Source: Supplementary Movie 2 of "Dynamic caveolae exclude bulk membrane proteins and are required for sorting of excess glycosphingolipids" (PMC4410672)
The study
Caveolae are small flask-shaped pits of the plasma membrane with a coat of caveolin and cavin proteins. The authors use genome editing to tag these proteins at their own genes, avoiding overexpression, and ask whether caveolae take part in endocytosis, what their membrane contains and what cells lacking them do differently.

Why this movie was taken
It is part of the basic description of the doubly edited line. Live mouse NIH3T3 fibroblasts express caveolin-1-GFP and cavin-1-mCherry from the endogenous loci; no other treatment is stated. Imaging is by total internal reflection (TIR), which lights only a thin layer next to the coverslip, so a spot's brightness can also depend on its depth. The single panel is a two-colour overlay, presumably green for GFP, red for mCherry and yellow where they overlap; the caption does not give the colours. It is a small cropped region, acquired at 1 frame per second, about 31 frames, played at 15x real time. No clock or scale bar.

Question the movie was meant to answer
How do spots carrying caveolin-1 and cavin-1 behave over time, and how do the two markers relate to each other?

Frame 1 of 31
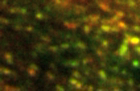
The lower plasma membrane of a living fibroblast carries caveolae, pits well under 100 nm wide that each appear here only as a diffraction-limited spot or part of a cluster. From other work, caveolin-1 inserts into the inner leaflet as oligomers made in the secretory pathway, while cavins first meet caveolin after it reaches the surface (PMC3754886) and stabilise the coat. Caveolin-1 can therefore travel without cavin-1, in Golgi-derived or endosomal carriers, whereas an assembled caveola should hold both. Because both tags sit at their own genes, the spots should reflect near-normal amounts of protein. The movie asks whether doubly marked spots stay put, move or leave, and whether the two coats separate.

At this moment most distinct spots contain both caveolin-1-GFP and cavin-1-mCherry, as expected of assembled caveolae, but in varying proportions. Brighter, elongated patches on one side probably hold several caveolae packed together. A few spots are dominated by caveolin-1, including a compact round one near the brightest cluster; a weaker cavin-1 signal coincides with it, so it is caveolin-1-rich rather than an obvious carrier lacking cavin-1. A few others are cavin-1-rich. Unequal tag brightness, depth or movement between sequential exposures could also skew these ratios, and one frame cannot tell anchored caveolae from mobile ones.

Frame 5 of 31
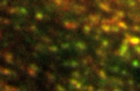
Over these four seconds, most caveolae stay where they are. The doubly marked spots, the packed clusters and the elongated caveolin-1-rich patch keep their positions, and no bright spot clearly leaves, as would be expected if the coated pits are anchored or only slowly mobile in the membrane. One small doubly marked spot, in the sparser membrane away from the clusters, is the exception. It creeps by about its own width in the first three seconds and then stops, with caveolin-1 and cavin-1 moving together while its neighbours hold still, so the movement is its own. It may be a less confined caveola still joined to the membrane, or a vesicle loosely tethered beside it.

The compact spot dominated by caveolin-1 also holds still and keeps its weaker cavin-1 signal, as a stationary caveolin-1-rich caveola or cluster would. Many spots shift together toward cavin-1 within the first second, but caveolin-1 partly recovers a second later, so a shared fluctuation in illumination or focus is likelier than caveolin-1 leaving the coats. No spot convincingly separates into its two components.

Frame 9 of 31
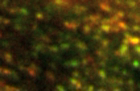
Most caveolae again remain in place, so eight seconds into the movie the surface population still looks confined rather than actively internalising. The brightest cluster, the elongated patch beside it and the isolated doubly marked spots all keep their positions, and neither marker visibly leaves a spot while its partner stays behind. This fits a coat in which caveolin-1 and cavin-1 are held together, probably restrained by neighbouring membrane or cortical actin, although neither is labelled here.

The small creeping spot rests for three seconds and then edges forward again in the last one, still carrying both proteins. Both signals weaken as it moves, while the isolated caveola near it keeps its cavin-1, so a slight retreat from the coverslip is likelier than loss of one coat component.

The elongated patch gains and loses caveolin-1 signal from one second to the next, too reversibly to indicate coat assembly and disassembly, and many other spots rise and fall with it. The compact caveolin-1-rich spot persists with its weaker cavin-1 signal, favouring a stable surface assembly over a passing carrier.

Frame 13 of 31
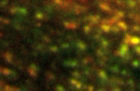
Twelve seconds in, the caveolae at this surface are still holding their places, with one exception. The brightest cluster, the elongated patch and the isolated doubly marked spots all persist, and none detaches. The small creeping spot, however, now moves every second, covering a little over its own width and coming to within about two widths of an isolated doubly marked caveola. Caveolin-1 and cavin-1 stay overlapped as it goes, cavin-1 the stronger. At about a third of a width per second it is still slow enough for a caveola sliding in the membrane, but steady advance in one direction suggests it is being pulled or guided rather than jittering in a confined patch.

Elsewhere the balance between the markers changes more than the positions do. One cavin-1-rich spot beside the main cluster gains caveolin-1 signal, mainly in the last second, while a weaker doubly marked spot below it loses cavin-1 signal and looks caveolin-1-rich. Neither sheds a separate cavin-1 or caveolin-1 spot, so noise, small depth changes or neighbours too close to resolve are likelier than coat remodelling. The compact caveolin-1-rich spot dims a little without moving, and its cavin-1 signal persists.

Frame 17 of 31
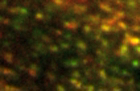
The small structure carrying both coat proteins now switches from creeping to rapid travel. From beside the isolated doubly marked caveola it turns through a large angle, is visible in transit a second later, and by the second second lies nearly three of its own widths away; it then keeps roughly that new direction while slowing, for about four and a half widths in all. Cavin-1 dominates. At the fastest step cavin-1 sits slightly ahead of caveolin-1 along the path, an offset that was absent during the creep and could come from exposing the markers in turn. A change from slow drift to fast, directed movement is what a tethered vesicle engaging a motor would show, or a caveola that has just pinched off; scission itself is not visible, and neither cytoskeleton nor bulk membrane is labelled. Cavin-1 travelling with caveolin-1 would mean that mobility does not require shedding the cavin coat.

The clusters remain anchored. The elongated patch loses caveolin-1 signal late, but many neighbours shift alike, so coat loss is unlikely. The compact caveolin-1-rich spot recovers from its slight dimming and still carries cavin-1, so bleaching does not explain that dip.

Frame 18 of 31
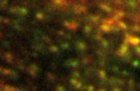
Over this single second, the coated population stays put. The brightest cluster, the elongated patch, the isolated doubly marked caveolae and the compact caveolin-1-rich spot all hold position, as expected of pits still attached to the membrane.

The mobile structure is still braking. It has shifted by about half its own width in its recent direction, the shortest of its last four steps, and remains a dim spot carrying both proteins, with a weaker cavin-1 contribution. As it slows, caveolin-1 and cavin-1 overlap again. Stop-and-go movement would suit either an intermittently transported carrier or a caveola meeting obstacles in the membrane. No separate cavin-1 spot appears beside it, so the ratio change does not show uncoating.

Cavin-1-rich and doubly marked spots near the brightest cluster broaden and shift slightly in balance, but focus softens across the field in the same second, so these changes among unresolved neighbours do not demonstrate fusion or coat exchange.

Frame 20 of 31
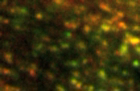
The mobile structure sets off again after its pause. It barely shifts in the first second, then advances more than a width along its earlier heading, where a caveolin-1-rich spot appears with a small cavin-1 signal just ahead. If the markers were exposed in turn, travel between exposures would separate them without uncoating. The field gives independent support: as focus recovers in this second, cavin-1 spots sharpen strongly while caveolin-1 spots improve much less, as expected if caveolin-1 was recorded first and cavin-1 a moment later. A faint caveolin-1 spot was already close by, but the new signal is much brighter and lies slightly to one side of it, so arrival of the carrier is likelier than brightening of a neighbour.

Most caveolae stay anchored, including the brightest cluster, the elongated patch and the compact caveolin-1-rich spot. Near the cluster, one blurred cavin-1-rich area fades as its neighbour becomes richer in cavin-1. No intermediate is seen, and distant spots gain cavin-1 in the same second, so the return of focus explains this better than coat exchange.

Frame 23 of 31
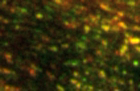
The small mobile structure makes two more advances in its earlier direction, separated by a pause. It moves about a width in the first second as a dim spot carrying both coat proteins, barely shifts in the next, then jumps about two widths. While slow, caveolin-1 and cavin-1 overlap; after the jump, caveolin-1 is clear, with only a faint cavin-1 signal probably just ahead. That repeats the earlier split, favouring travel between sequential exposures over uncoating. A dim doubly marked spot stays behind, so the carrier probably passed a stationary neighbour rather than leaving view. Persistent direction makes random diffusion less likely and suggests intermittent cytoskeletal transport, though detachment from the membrane remains unproven.

Around it, the clusters, isolated caveolae and compact caveolin-1 spot remain anchored. A small caveolin-1-rich spot appears near the lower doubly marked pair and stays put; it could be a docked arrival, but focus sharpens in the same second and may simply reveal it.

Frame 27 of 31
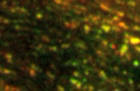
The mobile structure now makes a sustained run, advancing more than its own width nearly every second and without an obvious pause. It is faint in the first two seconds, so those positions are tentative. It then overlaps a stationary doubly marked caveola, which briefly brightens, and a second later it emerges beyond, near the elongated patch, leaving the resident looking much as before. It therefore passed without visible fusion or coat exchange.

Caveolin-1 trails and cavin-1 leads along the direction of travel, an offset neighbouring anchored spots lack. That fits sequential exposures of one moving object carrying both coat proteins better than channel misalignment or uncoating. If the spot is about a quarter of a micrometre wide, it moves at several tenths of a micrometre per second, compatible with motor-driven vesicle transport. No cytoskeleton is labelled, however, and scission was not seen.

The surrounding caveolae stay anchored, including the brightest cluster and the compact caveolin-1 spot.

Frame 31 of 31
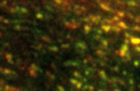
The mobile carrier's run ends at the elongated caveolar patch. It covers a little over one more width in the first second, reaching the patch's flank as a cavin-1-rich spot, then slows and settles at the lower end, barely moving in the last second. That end now holds more cavin-1 with overlapping caveolin-1, while the rest stays richer in caveolin-1. The clear offset between markers is lost once it settles, supporting sequential exposures rather than uncoating. A faint cavin-1 spot beside the patch was there before arrival, so it need not be shed coat.

The carrier may have docked, joined the cluster, or simply paused; fusion cannot be resolved, and the movie stops before showing whether it leaves.

Elsewhere, the brightest cluster, isolated caveolae and the compact caveolin-1-rich spot hold their places, the last still with a weaker cavin-1 signal. Over thirty seconds, most caveolae are therefore stationary, while one structure has been mobile throughout, first creeping and then travelling in runs and pauses, and has probably kept both coat proteins along the whole path. Whether it began by endocytosis remains unknown.

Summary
Caveolae are coated pits in the fibroblast's lower plasma membrane: caveolin-1 sits in the bilayer and, from other work, cavin-1 joins it at the surface and stabilises the coat (PMC3754886). Most distinct spots here carry both proteins in varying proportions, and nearly all hold position from 0 to 30 s, including the brightest cluster, the elongated patch and isolated caveolae. This suggests that pits are confined, perhaps through links to cortical actin, as described in other cells (PMC7054752). Marker ratios fluctuate reversibly and often field-wide, probably through illumination, focus, depth and noise more than coat exchange; focus blurs near 17–18 s and sharpens from 19 s.

One small structure behaves differently and can be followed from first frame to last. It creeps about two of its own widths in the first 12 s, resting from about 4 to 7 s. It then turns sharply beside an isolated caveola and runs, at up to about two widths per second, before slowing at 15–18 s. It runs again at 18–20 s, pauses for a second, and runs from 21 to 27 s, passing a resident caveola without visible fusion. By 30 s it has settled at the elongated patch, which gains cavin-1 at one end. Both markers accompany it almost throughout; in the last seconds the patch's own caveolin-1 hides its share.

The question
Largely. Caveolin-1 and cavin-1 occur together in most spots and stay together in place, as comparing frames 1, 9, 18, 23 and 31 shows. No spot convincingly splits into separate components. The mobile structure, followed through frames 1–31, carries both markers. They overlap when it is slow and separate along its path when it is fast, cavin-1 ahead, as expected if caveolin-1 was exposed first; cavin-1 spots also sharpen before caveolin-1 spots when focus returns at frame 20. The cavin coat therefore probably stays on during travel. Another moving structure from the same cell line, in a companion movie, shows the same offset and loses it on stopping. This movie shows neither scission nor whether the carrier came from the surface. One mover among some 50–80 resolved spots fits published estimates that roughly 1–10% of caveolae are released and mobile (PMC7054752), but one carrier and 30 s cannot give a frequency of caveolar endocytosis.

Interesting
The carrier changes from slow creep to fast runs at about 12 s, then keeps a broadly constant heading, pauses, and stops at a caveolar patch. This could be a tethered caveola or vesicle that pinches off or engages a motor, and ends by docking at a cluster. I am confident of the switch to directed movement, much less of scission or docking. Labelling microtubules, applying nocodazole, adding a neck marker such as EHD2 and recording longer could test these.

The compact spot near the brightest cluster is dominated by caveolin-1, yet a weaker cavin-1 signal coincides with it, and it barely moves for 30 s. It may be a caveolar cluster with an unusual coat ratio, or a docked endosome or carrier holding additional caveolin-1. Its persistence and double marking are clear, its identity unknown; endosomal markers, a surface-quenchable probe and correlative electron microscopy would separate these.

Some cavin-1-rich spots persist beside caveolin-1-richer neighbours (frames 1 and 31). As cavin-1 normally needs caveolin to bind membrane, they could be coats differing in composition, or cavin-1 elsewhere at the cortex. Confidence is low, because unequal tag brightness or incomplete editing could mimic this. Swapping tags, simultaneous two-channel imaging and super-resolution would help.

